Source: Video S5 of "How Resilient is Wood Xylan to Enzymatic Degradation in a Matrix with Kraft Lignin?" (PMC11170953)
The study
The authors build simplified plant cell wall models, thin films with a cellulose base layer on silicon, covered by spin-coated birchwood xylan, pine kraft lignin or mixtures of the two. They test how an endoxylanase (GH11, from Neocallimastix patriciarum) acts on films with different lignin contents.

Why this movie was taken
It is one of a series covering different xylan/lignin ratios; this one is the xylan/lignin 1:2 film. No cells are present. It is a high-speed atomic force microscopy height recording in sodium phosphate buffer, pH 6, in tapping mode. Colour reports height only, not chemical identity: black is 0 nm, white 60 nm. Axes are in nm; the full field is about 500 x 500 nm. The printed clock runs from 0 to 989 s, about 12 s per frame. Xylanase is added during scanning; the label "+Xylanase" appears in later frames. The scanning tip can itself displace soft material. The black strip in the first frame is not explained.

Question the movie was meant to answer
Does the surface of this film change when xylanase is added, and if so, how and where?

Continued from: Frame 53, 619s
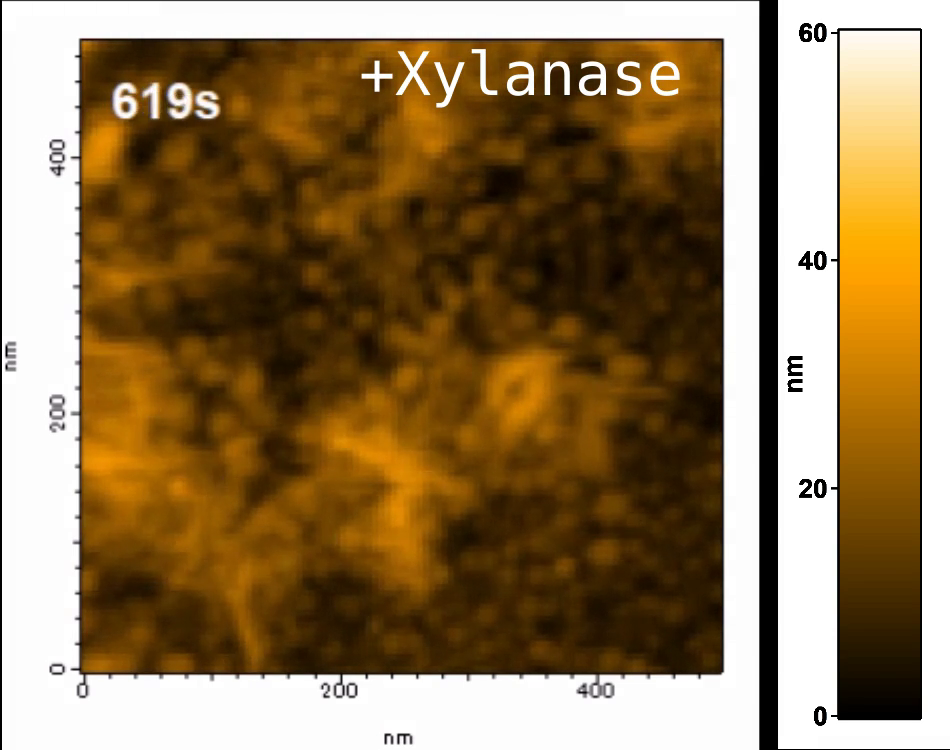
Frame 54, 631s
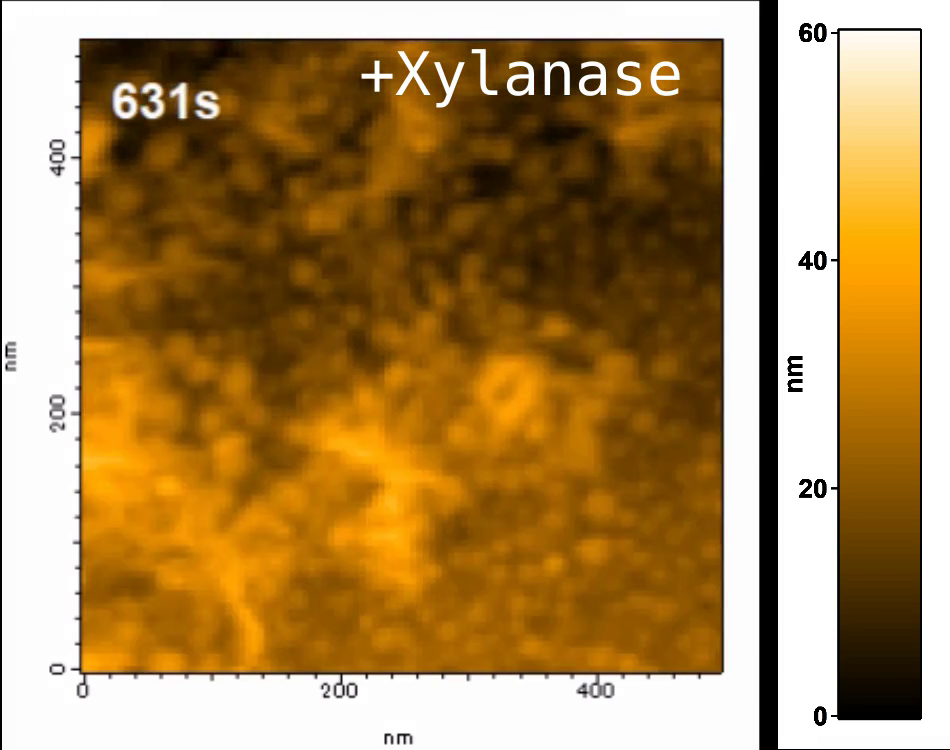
The film probably neither swells nor gains material here. Toward the bottom, hollow floors rise from about 8-12 to 20 nm and the central crest from roughly 30 to 38 nm, while the top is level or slightly lower. This rise is graded across the slow-scan direction and lifts floors and ridges alike, so a drifting height zero during the scan fits best. Xylan swelling should follow composition, and xylanase should lower the surface.

The losses seen by 619 s persist: neither the upright ridge nor the linking strand returns, as expected if polymer was truly removed or displaced. The central crest and the pit rim still stand.

Relative to its surroundings, the crest now has a clearer notch in its left flank, and the thin strand at lower left looks broader and more bent. Continued xylan cleavage could be loosening both, but the crest also carries streaks along the scan lines, so tip pushing or scan distortion could explain these small changes. Only their persistence would support further enzyme-driven weakening.

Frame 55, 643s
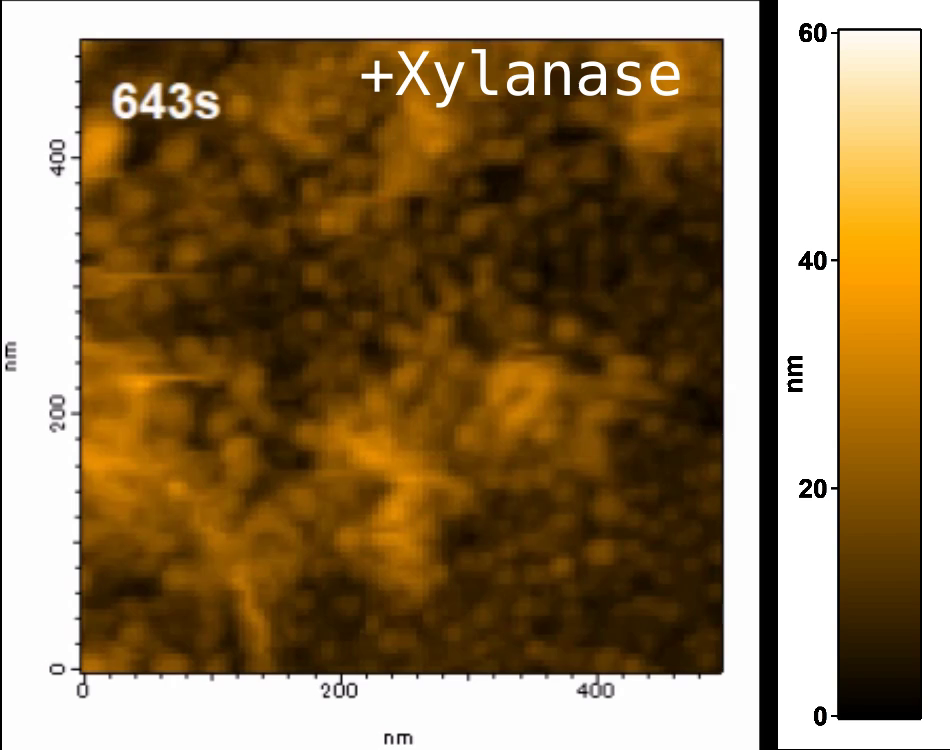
The film probably loses little material in this interval. The lower half falls back by about 10 nm, with hollow floors near 10 nm and the central crest near 30 nm again, while the top stays level or rises slightly. Floors and ridges drop together and the lumps between them survive, so this reverses the drift in height zero seen at 631 s. Xylan cleavage should instead lower accessible patches and spare lignin-shielded ones.

The notch in the crest's left flank persists, so polymer there may really have been lost or shifted, by xylanase, tip pushing or both. The lower-left strand is narrow and nearly straight again, so its broadening and bend at 631 s were probably scan distortion rather than loosening. The pit in the right-hand ridge looks less distinct, which could mean its rim is slumping or is just less sharply imaged. Fresh streaks on the left ridge follow the scan lines; they suggest disturbed tip contact, possibly on softened polymer, but no lasting loss shows there yet.

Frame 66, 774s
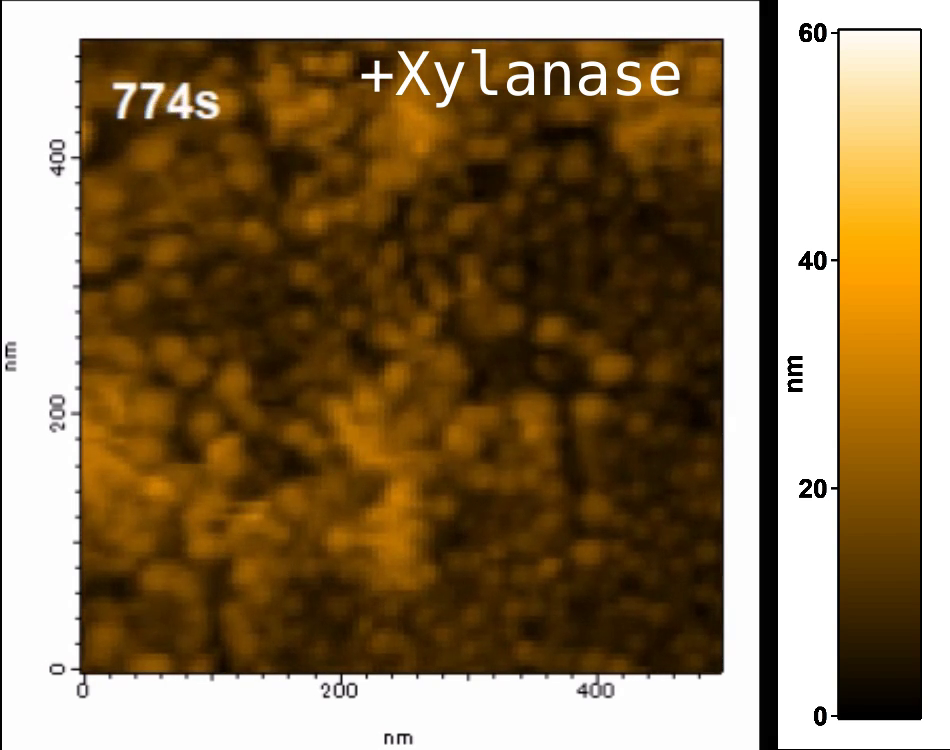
The film keeps losing its raised connecting material, while the packed lumps beneath largely stay put. The lower-left strand is gone by 667 s, with a groove in its place, and much of the left ridge has resolved into separate lumps, so the streaks there at 643 s probably did mark softened polymer. The pit rim on the right-hand ridge frays at 667-691 s and has broken into lumps by 703 s, beside a new groove; that ridge falls from about 28 to 21 nm. Losses then slow. Hollow floors stay near 6-8 nm, so these losses are not a height-zero shift.

The mound at the upper left edge passes from view by 774 s, but it was probably not digested: its neighbouring lumps slide about 17 nm toward the same edge between 643 and 774 s, carrying it out of the field.

GH11 is probably cutting xylan that binds the ridges, with the tip helping clear weakened pieces. The remaining lumps may be lignin-rich, with the slowdown reflecting dwindling accessible xylan. The rim's collapse shows that any lignin shielding there was at best temporary. The central crest persists but sinks slightly, so it may be eroding more slowly.

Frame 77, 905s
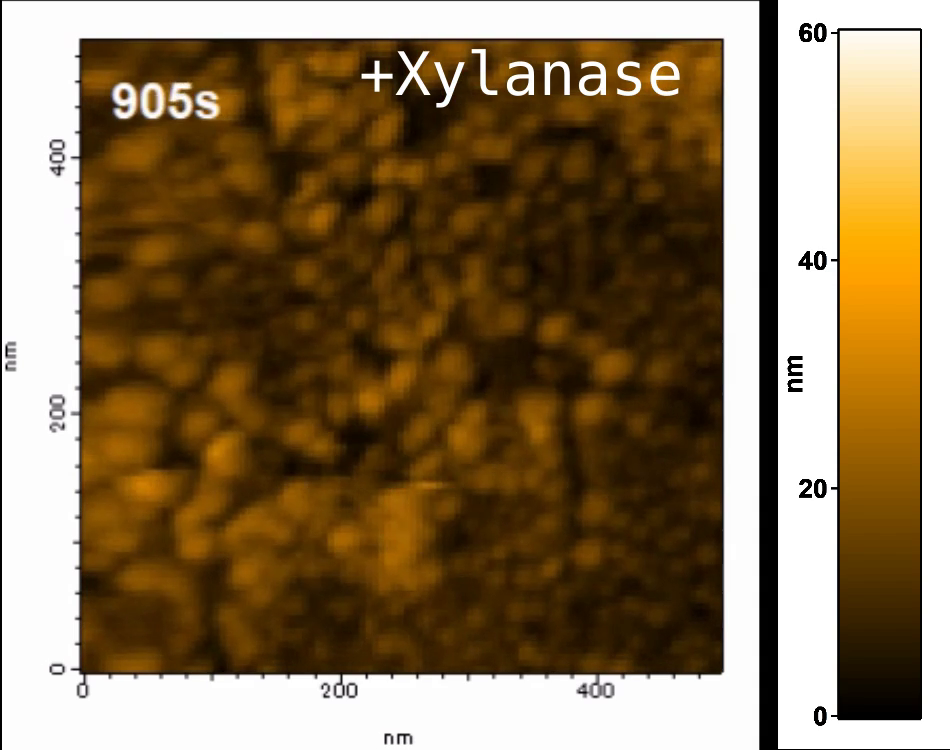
The film's last tall ridges are now failing in turn, probably because xylanase keeps weakening their binding material. The upper ridge frays along the scan lines at 834 s, is reduced to a short piece by 858 s and leaves lumps and a low gap by 881 s. The upper part of the central crest shrinks by 858 s and largely disappears by 881 s, with a pit near 5 nm there at 905 s. The right-hand floor barely changes, so a height-zero shift cannot explain these local losses. The rounded mounds of the former left ridge keep their height, near 27 nm; they slide about 10 nm toward the edge, so their wider spacing probably reflects scan distortion more than loss.

Prolonged survival followed by collapse within a few scans fits GH11 cutting xylan links until a ridge gives way, with the tip probably sweeping pieces off; cumulative tip wear remains possible. The remaining lumps may be lignin-rich. The slowdown noted at 774 s was therefore a pause, not exhaustion of accessible xylan. The crest's lower part still stands, slightly lowered, with a streak at its broken edge.

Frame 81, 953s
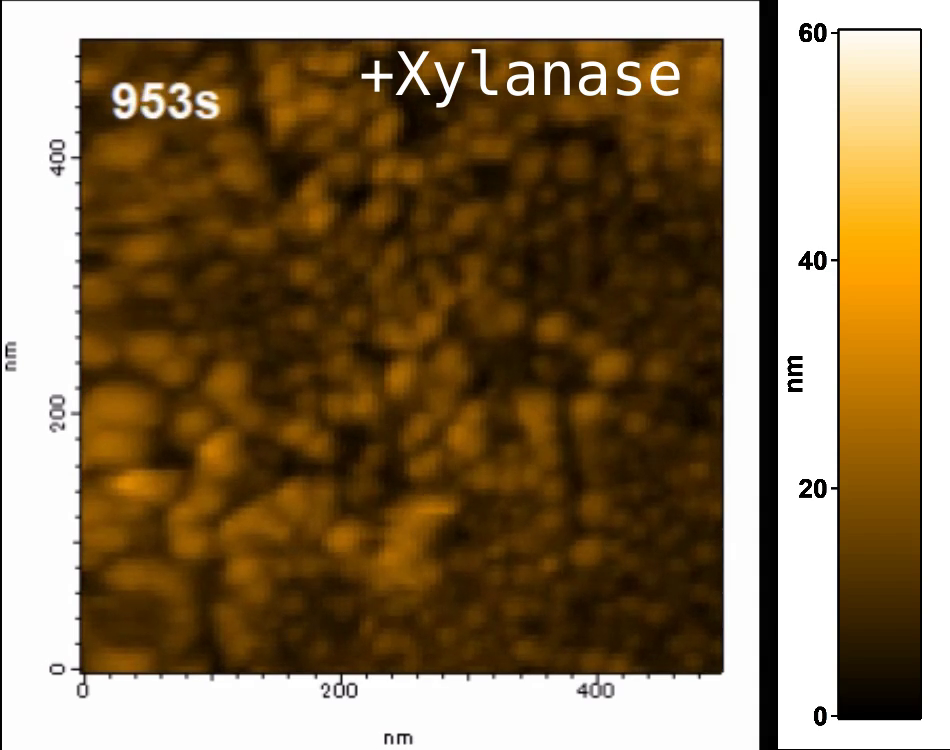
The film now loses material almost only at the broken edge of the central crest, which suggests that xylanase and the tip work on what is already exposed. By 917 s the crest's upper-left corner is gone and the remainder leans right with a raised tip. That tip breaks into streaks along the scan lines at 941 s, and by 953 s it is lower and the crest's top has retreated by roughly 10 nm. Where the corner stood, low ground with faint lumps is exposed. GH11 has probably cut xylan holding the crest together, so that the loosened end bends and is worn away by the tip; tip wear alone is still possible.

The rounded lumps just above the crest resist throughout: from 905 to 953 s they keep their places and stand about 13-18 nm above the nearby floor, each within about 0.5 nm. They therefore behave as compact or firmly anchored bodies, as expected for lignin-rich particles, although height alone cannot show their composition. The left-edge mounds and the right-hand floor also keep their heights, so the loss is local.

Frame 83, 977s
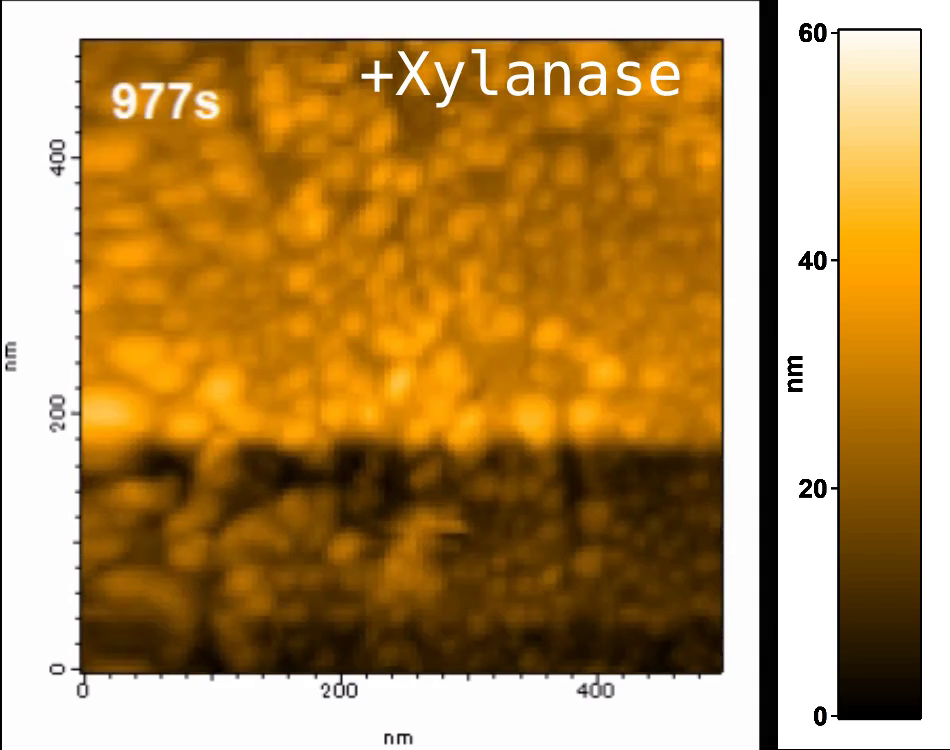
The film probably neither swells nor gains material here. At 965 s its lumps and mounds match those at 953 s, but at 977 s everything above one straight scan line reads about 20 nm higher, lumps and floors alike, easing toward the top. Enzyme action or swelling would follow the mix of xylan and lignin rather than a scan line, and the same rounded lumps can be recognised across the raised region. A jump in the height zero partway through the scan fits best, so heights on the two sides cannot be compared.

Below the step, the central crest still stands, but its upper end stays ragged. A streak trails from its right side at 965 s and another remains at 977 s, so the tip is probably still pulling at polymer loosened by xylan cleavage, or simply wearing it. Its apparent lowering is uncertain because the zero may also have shifted there. No new lasting loss is clear, and most lumps outlast this interval.

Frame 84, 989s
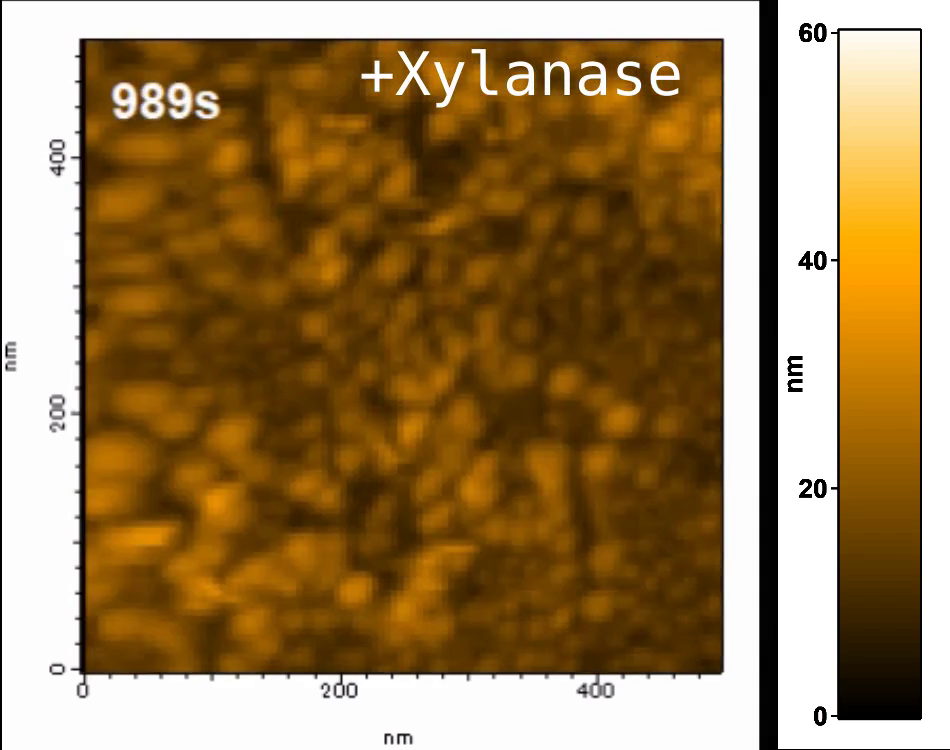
The film ends with no clear further loss: the raised area falls back by roughly 10-20 nm, floors and lumps together, and the same rounded lumps reappear. This confirms that the step at 977 s was a height-zero jump, not swelling. The whole pattern also sits about 35 nm lower in the field, which fits sample or scanner drift rather than moving polymer. Floors still read about 5 nm higher than at 965 s, so the crest remnant's height cannot be compared directly, but it keeps its leaning shape. Streaks at its tip and on the left-edge mounds suggest that the tip still tugs at loose material.

Over the movie, the ridges that stood for minutes in buffer were mostly lost after xylanase was added, leaving a lower, lumpy layer. GH11 probably cut accessible xylan binding the ridges, with the tip clearing weakened pieces; the lumps may be lignin-rich, perhaps still shielding some xylan. Another film of the series lost only about 8% of its relief over 950 s without enzyme, then broke into lumps after xylanase, which favours the enzyme. It was scanned over a larger field, however, and in a further film the tip swept ridges away before any xylanase, so tip wear remains possible.

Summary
The film imitates a lignin-rich secondary wall: xylan and kraft lignin, 1:2, over cellulose. GH11 xylanase cuts xylan backbones internally but cannot cut lignin. In buffer, ridges mostly 30-45 nm high and lump-floored hollows keep their outlines until 405 s, apart from reversible height-zero shifts and poor tip tracking. The highest fifth of the surface then stands about 23 nm above the lowest. A disturbed scan at 417 s leaves the image stretched and sharper, and the relief lower (about 20 nm). The xylanase label is present from 441 s. The relief falls to 19 nm by 453 s, and a flat-edged patch is gone by 488 s. By 560 s one arm of the central arched ridge has sunk and a neighbouring ridge leans. Connecting strands then fail (572-619 s), and the lower-left strand and right-hand pit rim follow (667-703 s). After a lull, the upper ridge and much of the central crest collapse (834-905 s). By 953 s the relief is about 12 nm, and at 989 s a lower, lumpy layer and a crest remnant are left. Probably, GH11 cuts xylan binding the ridges until they can no longer bear load, and the tip clears the weakened pieces. The surviving lumps may be lignin-rich; in maize walls, lignin forms nanodomains that xylan links to cellulose (PMC6341099).

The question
Yes, the surface changes after xylanase is added, and unevenly. Tall ridges and thin connecting strands sag, fray and break into lumps, while the low right-hand floor stays near 6-7 nm. Comparing 0, 191 and 405 s with 560, 774 and 953 s shows this best; 488, 584, 607, 703 and 881 s show individual failures. Local losses that persist while nearby floors keep their height cannot be height-zero shifts. The movie answers where and when clearly, but why only partly. Streaks at failing sites implicate the tip, and height cannot identify xylan. Companion films bracket the answer: one lost only about 8% of its relief over 950 s without enzyme, although each spot was scanned less densely, while in another the tip cleared ridges before any xylanase. Nor can one composition reveal how lignin content alters digestion.

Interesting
First, the relief is already lower at 429 s, one scan before the label, when the image is also sharper and stretched. Enzyme or flow may have arrived before the label, or a change in tip force may have flattened soft ridges. Confidence in the lowering is high, in its cause low. Adding plain buffer, then inactive GH11, at fixed tip force would separate these.

Second, structures fail one after another: the patch within about 50 s of the label, strands after two to three minutes, the upper crest after seven. This could mean each breaks once enough of its xylan links are cut, thick ones last, although tip wear could give the same order. Packed lumps outlast them all, and those above the crest keep their height from 905 to 953 s. Nanoscale infrared mapping or labelled xylan-binding modules, before and after digestion, could test whether they are lignin.

Third, a narrow, nearly straight groove beside the right-hand ridge remnant, seen from 703 s, is still recognisable at 989 s after drift. It could be the bed of a lost strand or a seam between domains with different compositions. I am fairly sure it persists, but its origin is a guess. Rescanning at another angle would exclude a scan artefact, and cellulose-specific probes would show whether the base is exposed.

